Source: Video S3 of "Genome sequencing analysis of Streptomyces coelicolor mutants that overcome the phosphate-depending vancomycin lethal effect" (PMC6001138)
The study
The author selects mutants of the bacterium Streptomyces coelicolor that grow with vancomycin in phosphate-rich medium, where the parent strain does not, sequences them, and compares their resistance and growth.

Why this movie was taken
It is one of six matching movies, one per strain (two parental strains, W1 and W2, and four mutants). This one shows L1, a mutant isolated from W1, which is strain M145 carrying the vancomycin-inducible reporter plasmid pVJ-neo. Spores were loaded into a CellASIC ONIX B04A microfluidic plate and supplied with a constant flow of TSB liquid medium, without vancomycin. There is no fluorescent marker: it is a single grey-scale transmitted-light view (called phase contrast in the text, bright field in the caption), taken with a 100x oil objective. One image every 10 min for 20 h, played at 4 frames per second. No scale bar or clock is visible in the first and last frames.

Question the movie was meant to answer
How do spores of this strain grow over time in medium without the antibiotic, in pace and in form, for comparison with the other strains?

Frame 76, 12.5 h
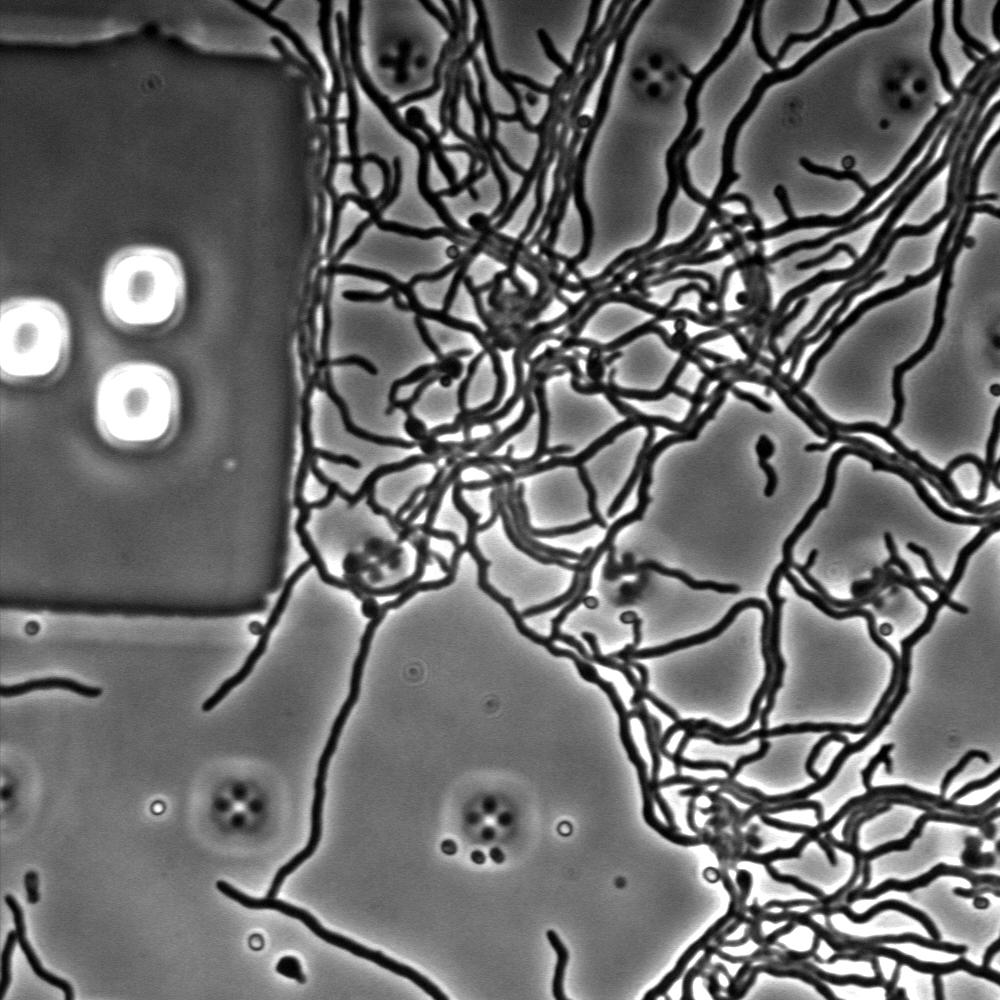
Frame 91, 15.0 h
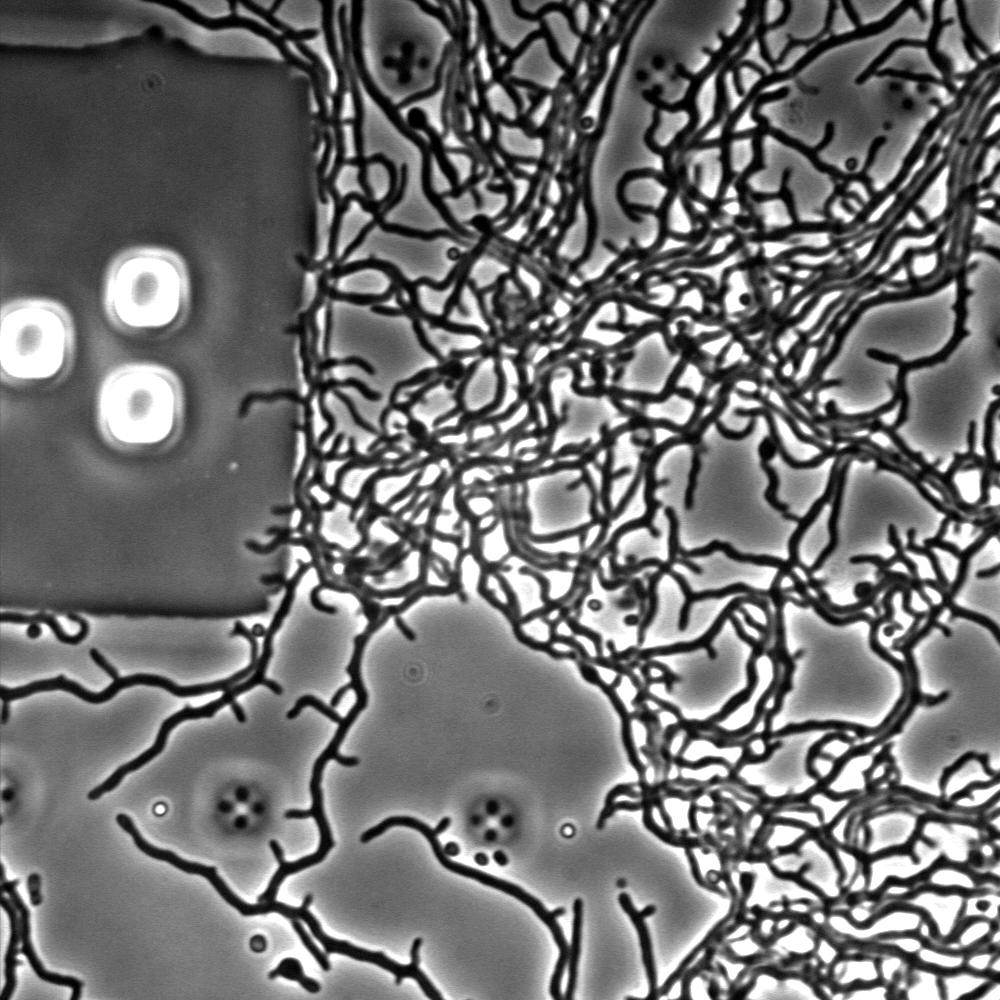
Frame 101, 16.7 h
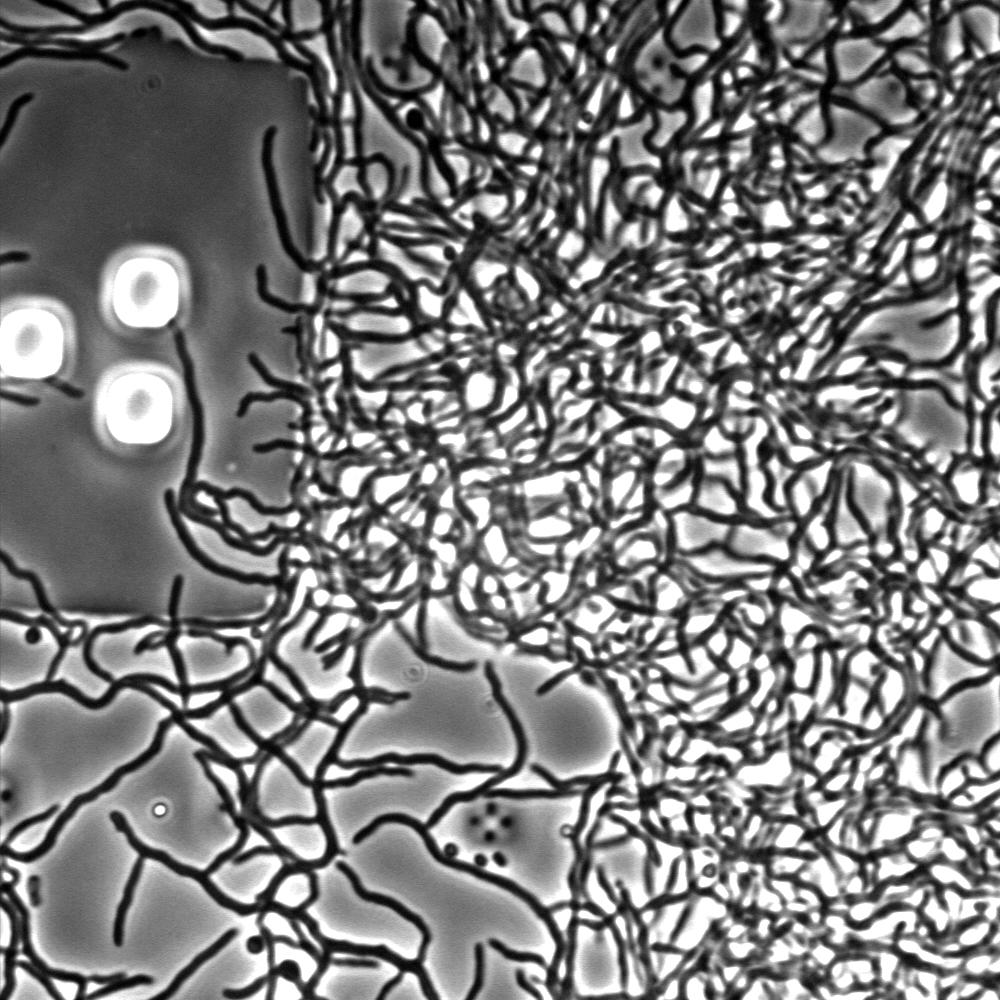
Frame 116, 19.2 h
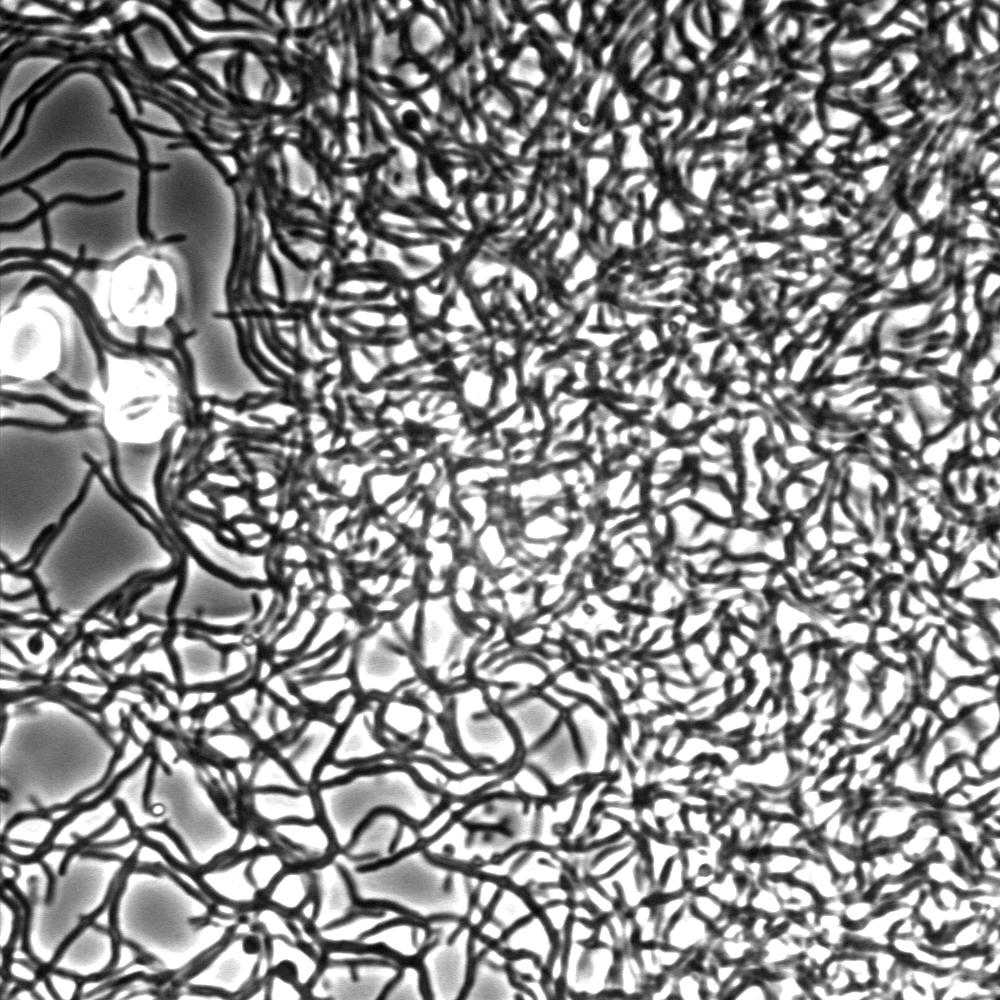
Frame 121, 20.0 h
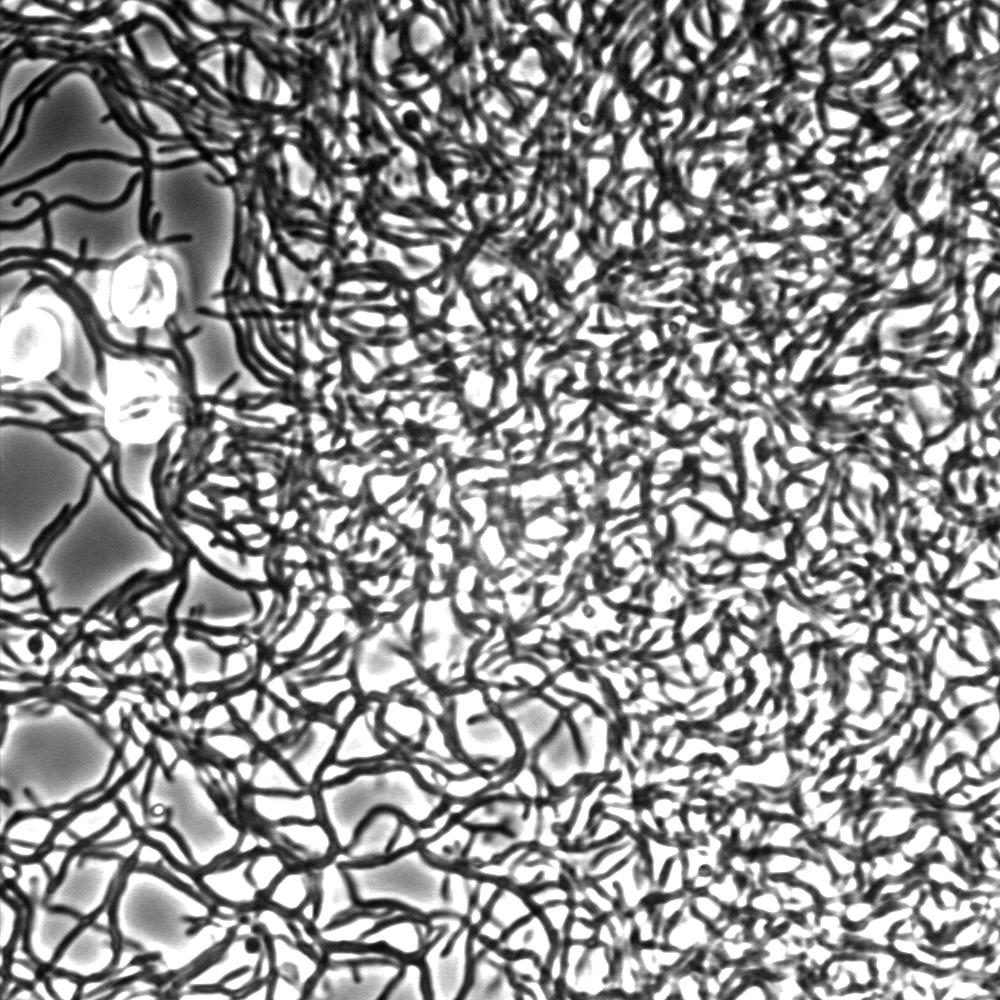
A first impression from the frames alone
Growth restarts from buds behind the old tips, many of which stay silent. Seen: at 14.8-15.3 h many short buds appear along trunks. Several old tips scarcely move while nearby buds become long branches by 16.7 h, though some old tips do resume. Established: growth needs a polarity complex at the tip, and AfsK-driven disassembly can turn one tip into several subapical sites. Inference: the arrest may have dismantled apical growth sites and redistributed them, so a transient stop reshapes mycelial architecture. This is separate from what caused the arrest.

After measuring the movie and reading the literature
Growth pause, then side branches and tips restart
In one movie, filaments of this soil bacterium nearly stopped growing for about an hour and then restarted from many of their old tips (22 of 39 by automated count, often more slowly) as well as from side buds, and whether the pause itself moved growth away from the tips remains untested.

What could not be tested comes first: there is no polarity marker, no imposed pause and no unpaused movie of L1 or L5, so neither the cause of the stop nor its effect on growth sites can be established.

The stop itself is real. New hyphal area per frame in L1 falls from about 5,000 pixels at frame 78 to 61 at frame 86 and recovers to about 5,000 by frame 94; the file is not frozen.

Side buds then grow along older trunks. On the sparse trunk, 2 of 4 sit by eye at spikes already present at frames 80-82, before the trough. Old tips are mixed. Of 8 sparse tips followed, 4 resume, 2 main tips end silent and 2 short branches barely move. Recovery is incomplete: tip A ran at about 25-28 pixels per frame before and 10-16 after, while two buds grew as fast or faster. Across the field, 22 of 39 recent tips extend after the stop (56%), like the 57-68% before it, but by less. Lateral outgrowth is 4.6 per 1000 pixels against 3.6-6.2 before, or about 6.9 if corrected for the stopped frames; in the sparse region it rises, 12 against 4-8. So the reader's observation holds locally, and a field-wide shift is not clear.

L5 is the one other movie that pauses, at frame 77. Side buds jump from about 1 to 5 per 1000 pixels, roughly twice what the unpaused parents accumulate over the same frames, yet 9 of 11 tips extend again, two traced ones near their earlier speed. A bud burst after a pause is therefore plausible. But the movie with the burst keeps its tips, and the movie with weak tips lacks a clear field-wide burst, so general dismantling of tips is not supported. It is not excluded for single tips in L1.

Known work shows that branch sites are stored behind moving tips before they grow out, and that AfsK overexpression can break up a tip complex. Stored sites restarting together with surviving tips is my preferred account, at about 60%; the bud rise in L5 is more than it simply predicts.

L1 and L5 share a vanS mutation, but one movie each cannot separate a strain trait from a supply or temperature fault. The parts of the paper read report none of this; Figs 1-3 were not opened. The decisive test is an imposed flow stop with DivIVA-GFP in parent and mutant.

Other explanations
1. The stop dismantled tip growth sites and redistributed them (first reader), about 20%. For: B and C silent in open space, slower resumption of A, buds b1 and b2 as fast or faster, L5 rise in laterals. Against: 22/39 L1 and 9/11 L5 tips extend; the movie with the clear bud rise (L5) has recovering tips, and the movie with weak tips (L1) has no clear field-wide bud rise. Required test, a polarity marker through an imposed pause, cannot be run.
2. Tips silenced by crowding, contact or damage: plausible for some, about 40% as a contributor. One L5 hypha turned phase-pale. That silent tips favour crowded zones is an impression, not tested; B and C are in open space.
3. Ordinary age-related rise in branching: contributes. W1 rises 1.2 to 3.1 and W2 1.2 to 3.2 per 1000 px without pausing. Does not explain the L5 jump in size or speed.
4. Imaging artefact: rejected.
5. Cause of the pause, supply or temperature fault against an effect of the shared vanS mutation (L1 and L5 both carry it): cannot tell. One movie per strain; troughs at f86 and f77.

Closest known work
Nearest opened: PMC3297577 (passages only): in steadily growing S. coelicolor, DivIVA foci left by tips later make branches. Same: latent sites behind tips. Differs: no pause. 
PMC13432765 (passages): states that AfsK overexpression disassembles the apical polarisome and leads to multiple sites, citing Hempel 2012, which was not opened. Same: loss of tip growth with side sites. Differs: induced kinase.
PMC6727546 (passages): tracking software, no pause passage found.
PMC6262040, PMC3575473: search results only.
Left as new: side-branch outgrowth following a spontaneous pause, in 2 movies, uncontrolled.

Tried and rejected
First tip count without an intensity filter included posts and halo patches; redone. Path traces T2, T5, b3, b4, b6, b7 and the later part of G took short cuts along other hyphae and were discarded. My first statement that tip A regained its earlier speed was wrong (window average included frames before entry) and is withdrawn. Catch-up as a full account of the L5 bud rise is withdrawn. Frame freeze rejected. Literature searches found no pause-then-branching report in Streptomyces, within ten searches of titles and abstracts.

